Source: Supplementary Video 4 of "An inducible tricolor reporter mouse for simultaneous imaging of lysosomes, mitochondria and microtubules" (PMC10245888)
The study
The authors build a Cre-dependent reporter mouse whose cells make BFP-Lamp1 (lysosomes), mitochondrially targeted mKate2 and EGFP-alpha-Tubulin (microtubules), and use it to study organelles in native tissue, mainly lung.

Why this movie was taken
It belongs to a set testing live imaging in fresh tissue. Sox9-CreER and tamoxifen, given two days before harvest, switch on the reporter in scattered epithelial progenitors of mouse lungs taken at E12.5 or E13.5 and kept as explants at 37°C. A single greyscale panel most likely shows BFP-Lamp1 alone: bright signal marks lysosomes; cell outlines are not labelled. Spinning-disc confocal, 40x air objective, deconvolved. 61 frames. The paper describes imaging over several hours; the printed clock appears to run 0 to 1 min, so it may be uncalibrated and the frame interval is uncertain. Scale bar appears to read 20 µm.

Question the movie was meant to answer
How do lysosomes behave over time in living embryonic lung epithelial progenitors, and can the reporter signal be followed throughout?

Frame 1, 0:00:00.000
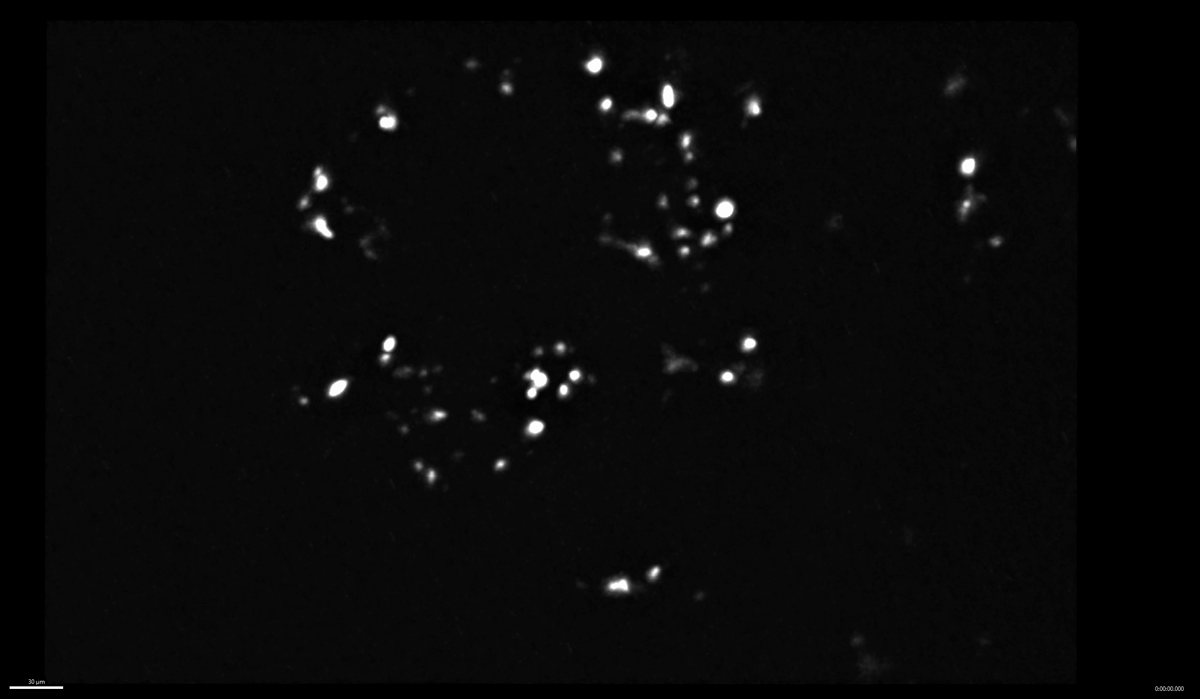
The Sox9-positive progenitors at the tips of the embryonic lung's branching epithelium divide and build new airway, and their lysosomes handle degradation and nutrient sensing as they do so. Lamp1 is a heavily glycosylated protein of the lysosomal membrane, also present on late endosomes, so BFP-Lamp1 reports where these compartments are, not whether they are acidic or degrading. In other cells, kinesin and dynein carry lysosomes along microtubules in both directions (PMC9452499).

The reporter is on in a scattered subset of cells, as expected from tamoxifen-driven recombination. The companion tubulin view of the same field outlines them: tapered, elongated cells form a ring with their narrow ends pointing inward, so the broad dark centre is probably the lumen side of a bud. In the upper arc of this ring, most Lamp1 signal starts in the outer, presumably basal, half of each cell. One lysosome sits on a thin process outside the ring's isolated lower cell.

The printed bar reads 30 µm, but it would make these cells about 60–90 µm long, against roughly 20–30 µm in E12.5 lung explants (PMC8570695), so it probably overstates distances. By it the largest Lamp1 bodies would be about 10 µm wide. They are probably tight clusters or swollen endolysosomes, enlarged further by saturation and blur.

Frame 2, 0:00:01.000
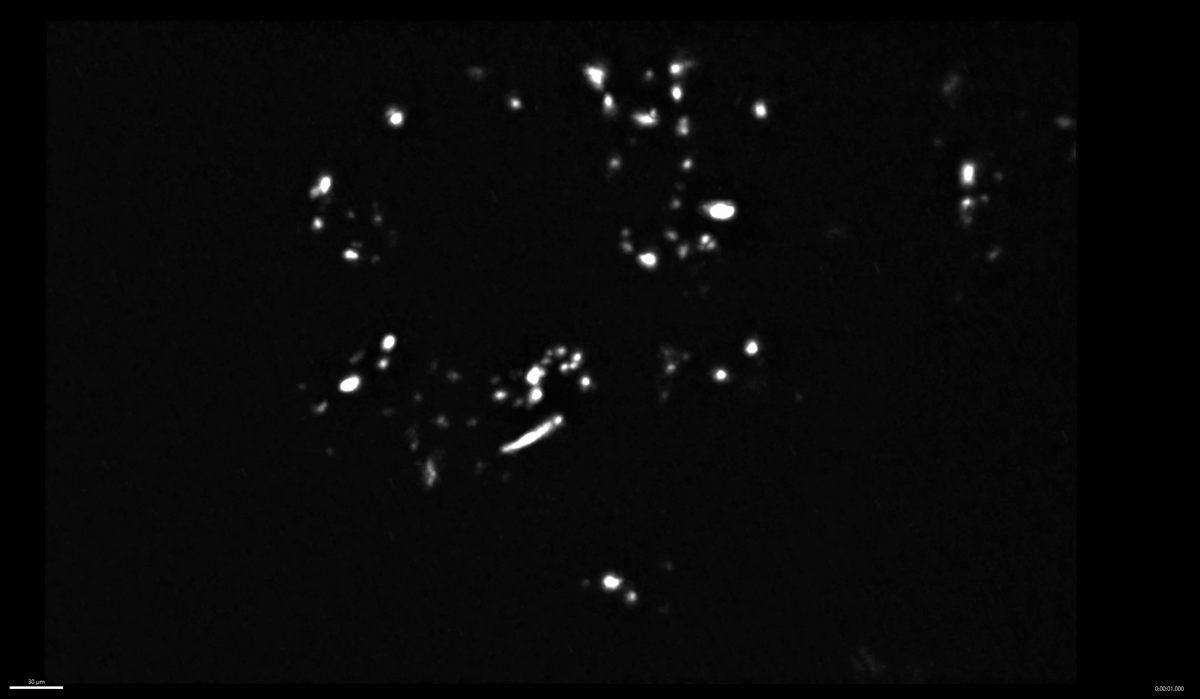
The lysosomes rearrange within their cells while the cells themselves stay put. Several large bodies shift only slightly, whereas many small puncta can no longer be matched one to one. Such jumps would be too fast for kinesin or dynein (about 1 µm/s in other cells) if the interval were truly one second, even allowing for an inflated scale bar, so the real interval is probably much longer.

The clearest change is in the cell just below the central progenitor, where a Lamp1-bright rod now lies across the position of a previously compact body. It follows that cell's long axis for about two fifths of its length (39 µm by the printed bar). It could be an extended lysosomal tubule or a row of lysosomes on a microtubule track. A body smeared by fast movement is less likely, because the rod stays bright along its length and carries nearly three times the displayed signal of the earlier body, though clipping of that body leaves this open; neighbouring puncta are not streaked, so whole-tissue drift is not the cause. At another body, the faint tail has gone and two small puncta lie nearby, compatible with retraction, scission or dispersal of a vesicle chain.

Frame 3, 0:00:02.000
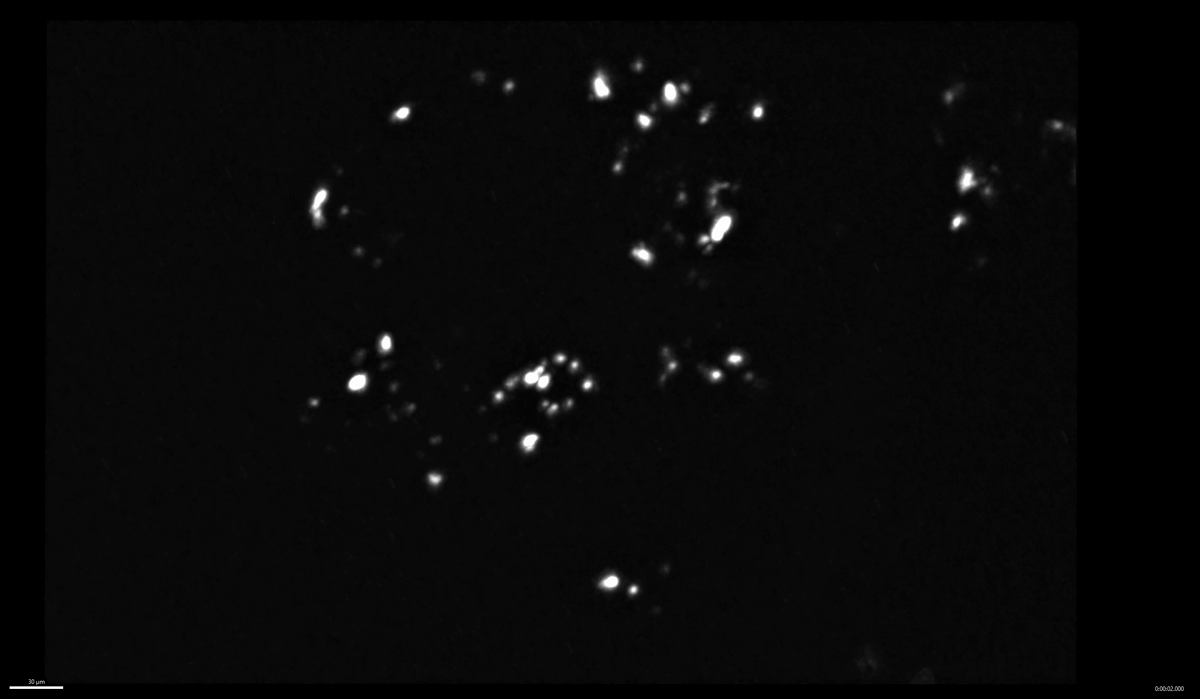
The Lamp1-bright rod in the lower central cluster was short-lived: a single compact body now sits near the rod's midpoint, much as before it appeared. This return weakens the idea of a row of separate lysosomes, which would have had to regroup, and favours one body that stretched and recoiled or was smeared by motion during acquisition. A few small puncta now lie near the rod's former upper end; they could be fragments, but they could equally be lysosomes arriving from nearby.

Above it, two large bodies have drawn side by side, and smaller lysosomes partly encircle a dark area, probably a nucleus or other space that lysosomes cannot enter. Contact is compatible with docking or fusion, but both remain distinct. In the upper right cluster, the largest body has moved several micrometres and turned, coming to rest against small puncta. By contrast, the isolated lower pair barely moves, so lysosomes are moving individually, not with tissue drift.

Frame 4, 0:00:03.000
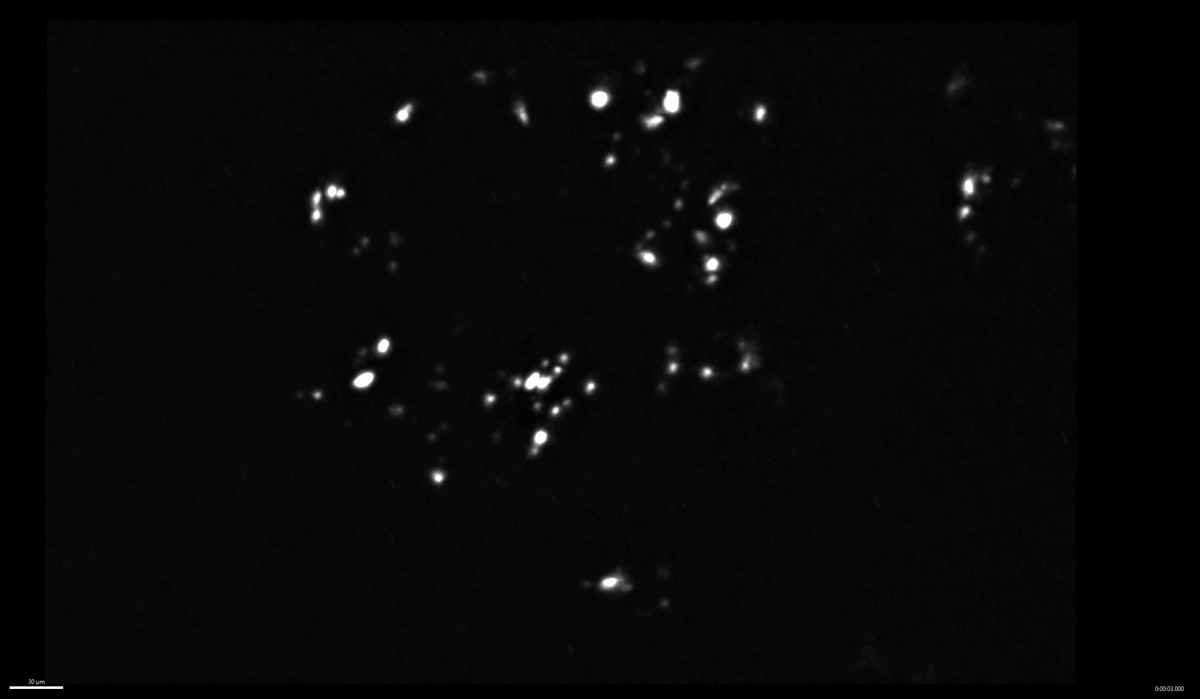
The large Lamp1 bodies are being pulled apart and brought together, which supports the idea that some are tight groups of lysosomes rather than single giant organelles. In the upper left cluster, the elongated body now resolves into two bodies, with two more puncta beside them. In the upper right cluster, the large elongated body has become round, and a second bright body with a small companion now lies below it. Separation of touching lysosomes or fission would both explain this, as could a lysosome entering the focal plane.

The opposite happens in the isolated lower pair: the smaller lysosome is no longer separate, and faint signal now abuts the larger one. This could be docking or fusion, but loss of focus is also possible. In the central cluster, the two large bodies remain distinct despite prolonged contact, so contact there has not yet led to visible fusion. Small puncta reshuffle around the dark area without filling it, consistent with an excluded space such as a nucleus.

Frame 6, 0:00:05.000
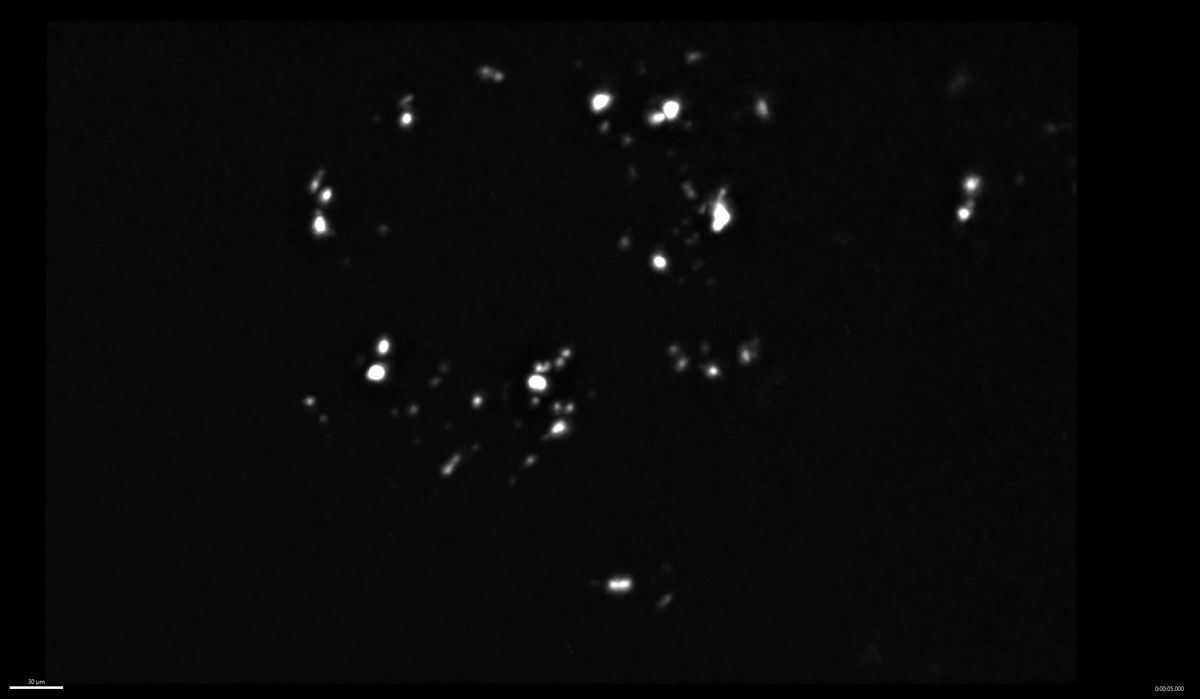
The central progenitor holds its two large lysosomes in very close contact: the Lamp1 bodies drew nearer and now appear as one rounded body. The signal is saturated there, so a seam between two docked organelles would be hidden. Overlap in depth would look the same, and Lamp1 cannot report whether contents mixed, so membrane fusion is possible but not shown.

In the upper right cluster, the second bright body and its companion disappeared from below while the main body became large and irregular, with a tapered extension. They may have been carried up to join it or left the focal plane; the uneven outline suggests a clump more than one rounded organelle.

Other bodies elongate. The isolated lower lysosome, on a thin process at the pole of its cell, is now a short bar with hints of two lobes, favouring docked neighbours over completed fusion. A once-compact body at the outer end of the cell below the central progenitor has become a dimmer rod, compatible with tubulation, separation or motion blur. To the left, a large lysosome slid along its cell's edge toward the lysosome at the pole of the oval cell above; these lie in adjoining cells, so they can come close without docking.

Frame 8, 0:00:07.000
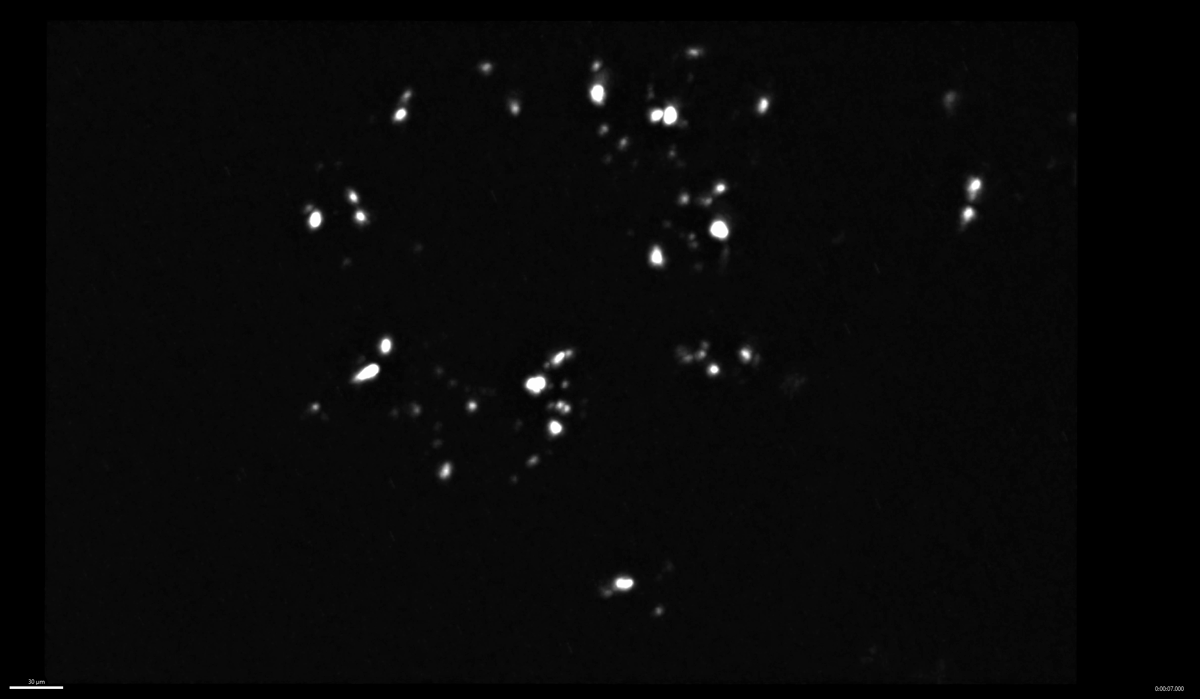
Lysosomes now travel across and along their cells. In the crescent-shaped cell on the left of the ring, two bodies shift together from the outer side to the inner side of the dark, probably nuclear, space, while the largest body barely moves. They may share a track, though replacement by lysosomes entering focus remains possible. In the narrow cell at the top, a doublet separates and one member, briefly streaked, runs about a quarter of the cell's length inward along its long axis, compatible with motor-driven transport along a microtubule.

In the central progenitor, the rounded Lamp1 body opens into two touching lobes, which fits close docking or overlap, with fusion at most partial. The upper right clump also loosens, becoming a compact body with separate puncta around it, which supports reversible clustering of lysosomes.

The large lysosome beneath the oval cell moves away from that cell's pole, then returns partway and stretches, as a lysosome pulled from one end might. Meanwhile the dim rod compacts, so elongation is often transient.

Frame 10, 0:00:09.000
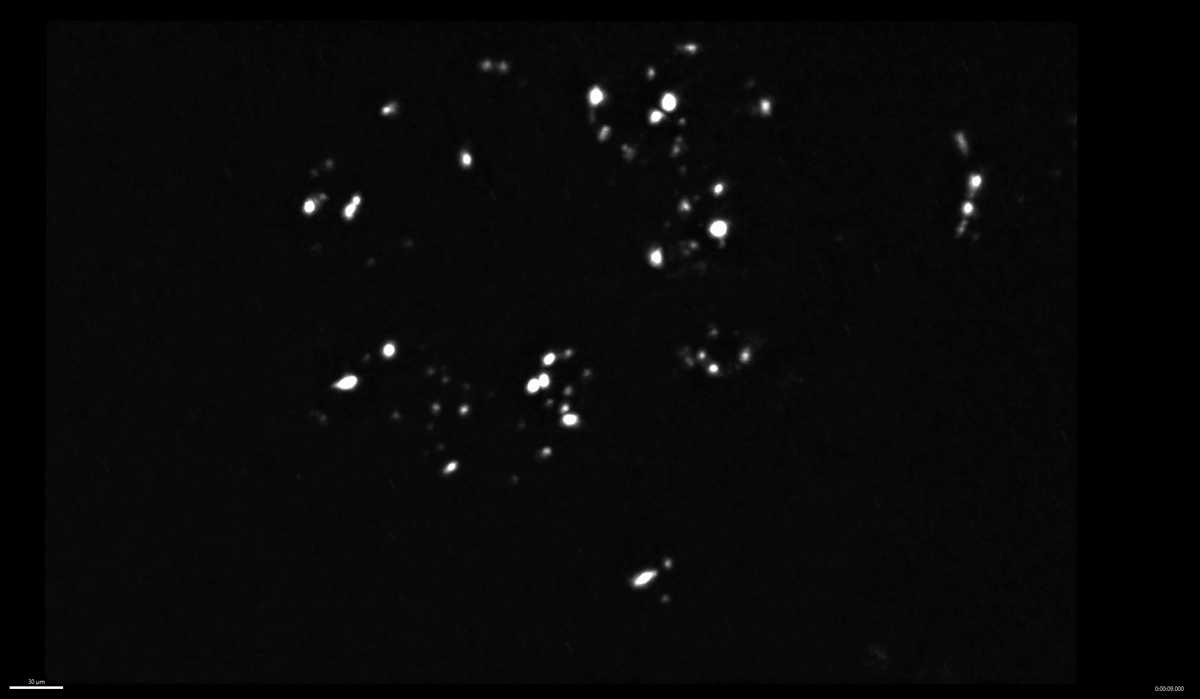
A lysosome apparently crosses the hooked cell at the upper left in a single interval: a bright body appears in the narrow inner process while the bright outer body loses about half its signal. The gain roughly matches the loss, so part of the outer group probably ran about half the cell's length toward the lumen, past the likely nucleus. Entry into focus remains possible, since no intermediate position was sampled.

Elsewhere lysosomes alternate between runs and pauses. The traveller in the narrow top cell turns back and rejoins its partner, compatible with opposing kinesin and dynein activity. At the far right, a dim body jumps toward a bright pair and pauses in line with it; it started in a neighbouring cell, so alignment need not mean a shared track. The large lysosome beneath the oval cell shifts farther outward and holds with its tapered end facing away.

The isolated lower lysosome opens briefly into a beaded row, then compacts at the pole of its cell. It has moved in from the thin process, and the beading favours a cluster over one rigid organelle. In the central progenitor, two rounded organelles now barely touch, which fits reversible docking or overlap. The two bodies on the inner side of the crescent cell draw into contact.

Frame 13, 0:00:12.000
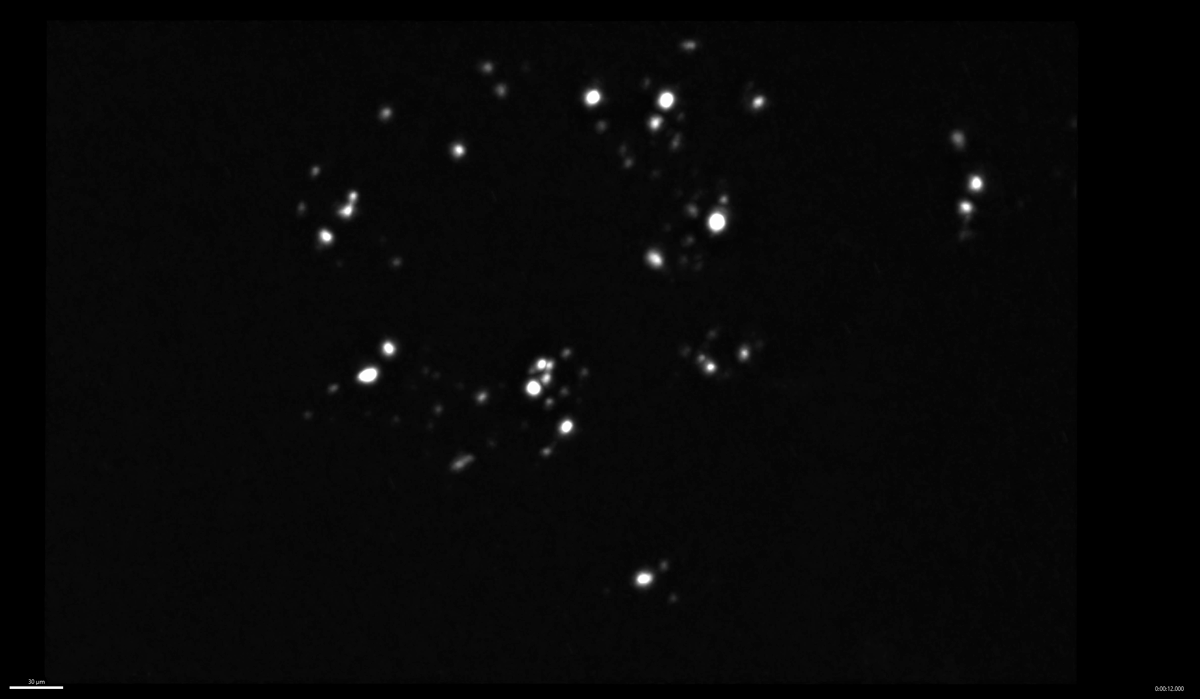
Lysosome movement in these progenitors is slowing: positions now change by only about a third as much per frame as at the start, although the cell outlines changed little in either period. The cause is unknown; tissue settling, light exposure or a changing acquisition interval could each contribute.

Clusters meanwhile separate into smaller units. In the crescent-shaped cell, one Lamp1 body splits in two; the brighter part moves away and then slows, leaving dim puncta behind. That sequence fits one lysosome being pulled from a docked group by a motor, or true fission, though I cannot tell which. In the central progenitor, the two touching large bodies stay paired until the last step, when one becomes a smaller, dimmer punctum and a new punctum appears beside the body above. Division or separation of a clump would explain both, as would a shift out of focus.

The large lysosome beneath the oval cell reverses and moves back toward that cell's pole in shrinking steps, with a small punctum trailing its tapered end. The top doublet parts again, so its contact is also reversible. Total displayed Lamp1 signal is about a third below its starting value, but bodies dim unevenly, so focus changes contribute as well as any bleaching.

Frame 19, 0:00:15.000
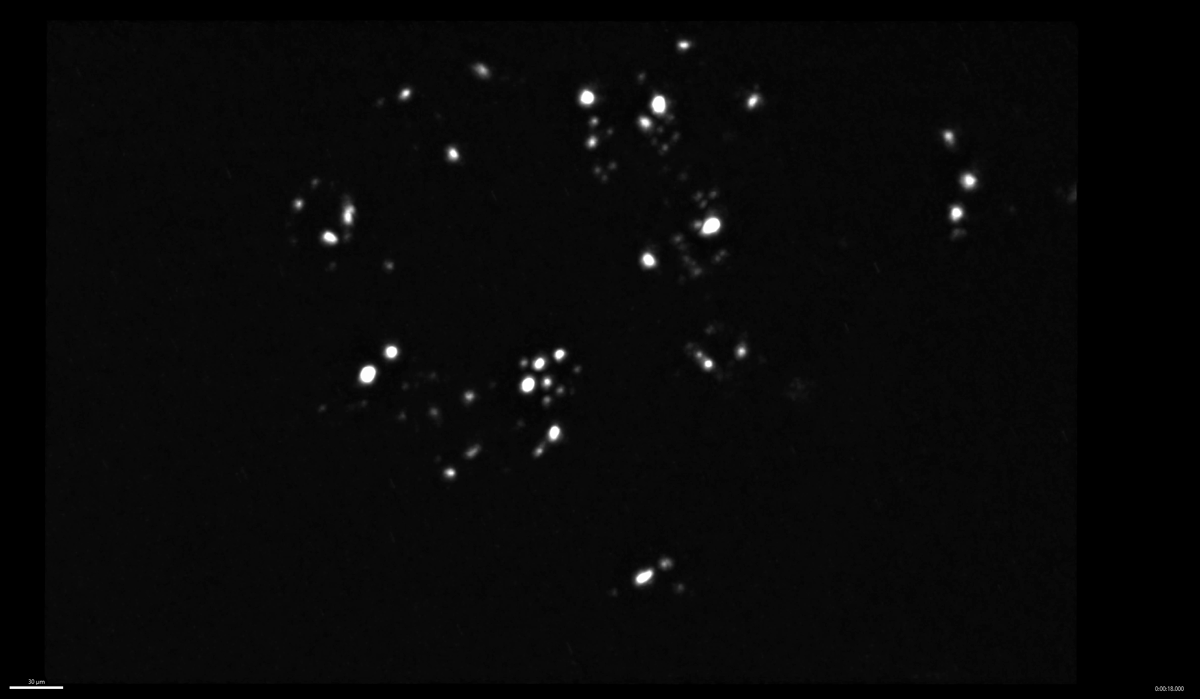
Lysosomes in these progenitors keep separating into smaller units, in quick steps followed by holds. In the cell below the central progenitor, the dim rod near the outer end shortened and resolved into two bodies; then one of them jumped away in a single step while the other stayed in place, roughly doubling the gap, which then held. That one-sided move fits undocking or fission followed by motor-driven transport of one member, though no force or track is visible.

In the central progenitor, one of two touching lysosomes left its partner in a single step, while a dim punctum nearby became bright. The departing lysosome probably docked there, but a focus change could also contribute.

Contact remains reversible: in the broad top-centre group, the outer large body stretched, opened into two, closed again and rounded up, while a dim clump on its inner side dispersed into separate puncta. Conversely, the doublet in the neighbouring narrow cell drew together into one elongated body, which could be docking or overlap. The main bodies remain bright and traceable, so the reporter signal persists.

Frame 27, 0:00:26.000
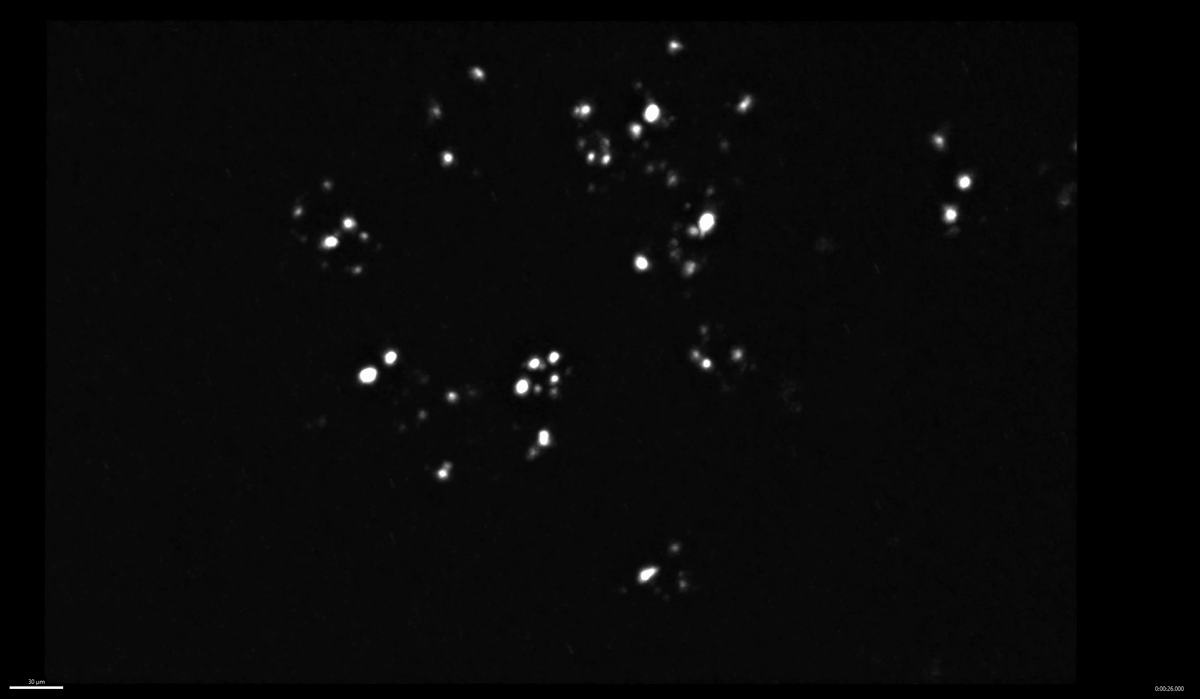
The progenitors' lysosomes are now regrouping as well as separating, which suggests a reversible balance of docking and dispersal. The two bodies that parted in the cell below the central progenitor stay apart for most of the interval, then close the gap in two steps and touch again, so that separation was temporary.

The clearest redistribution is in the broad top-centre group. A bright lysosome on its outer side first trails a short chain of puncta, then dims and becomes two-lobed, while puncta nearer the lumen gather into a compact group with two brighter members. The outer body loses more than half its displayed signal as the inner puncta roughly double theirs, which favours transfer of Lamp1 membrane, by fission or dispersal of docked vesicles, over a simple focus change.

In the hooked cell, the dim outer lysosome edges around the likely nucleus toward the inner process, where its brighter partner already sits. Central large bodies hold their arrangement while small ones shift, perhaps because size or crowding limits transport. Many right-hand cells share a slight displacement, suggesting slow tissue movement, though it cannot explain these opposing moves.

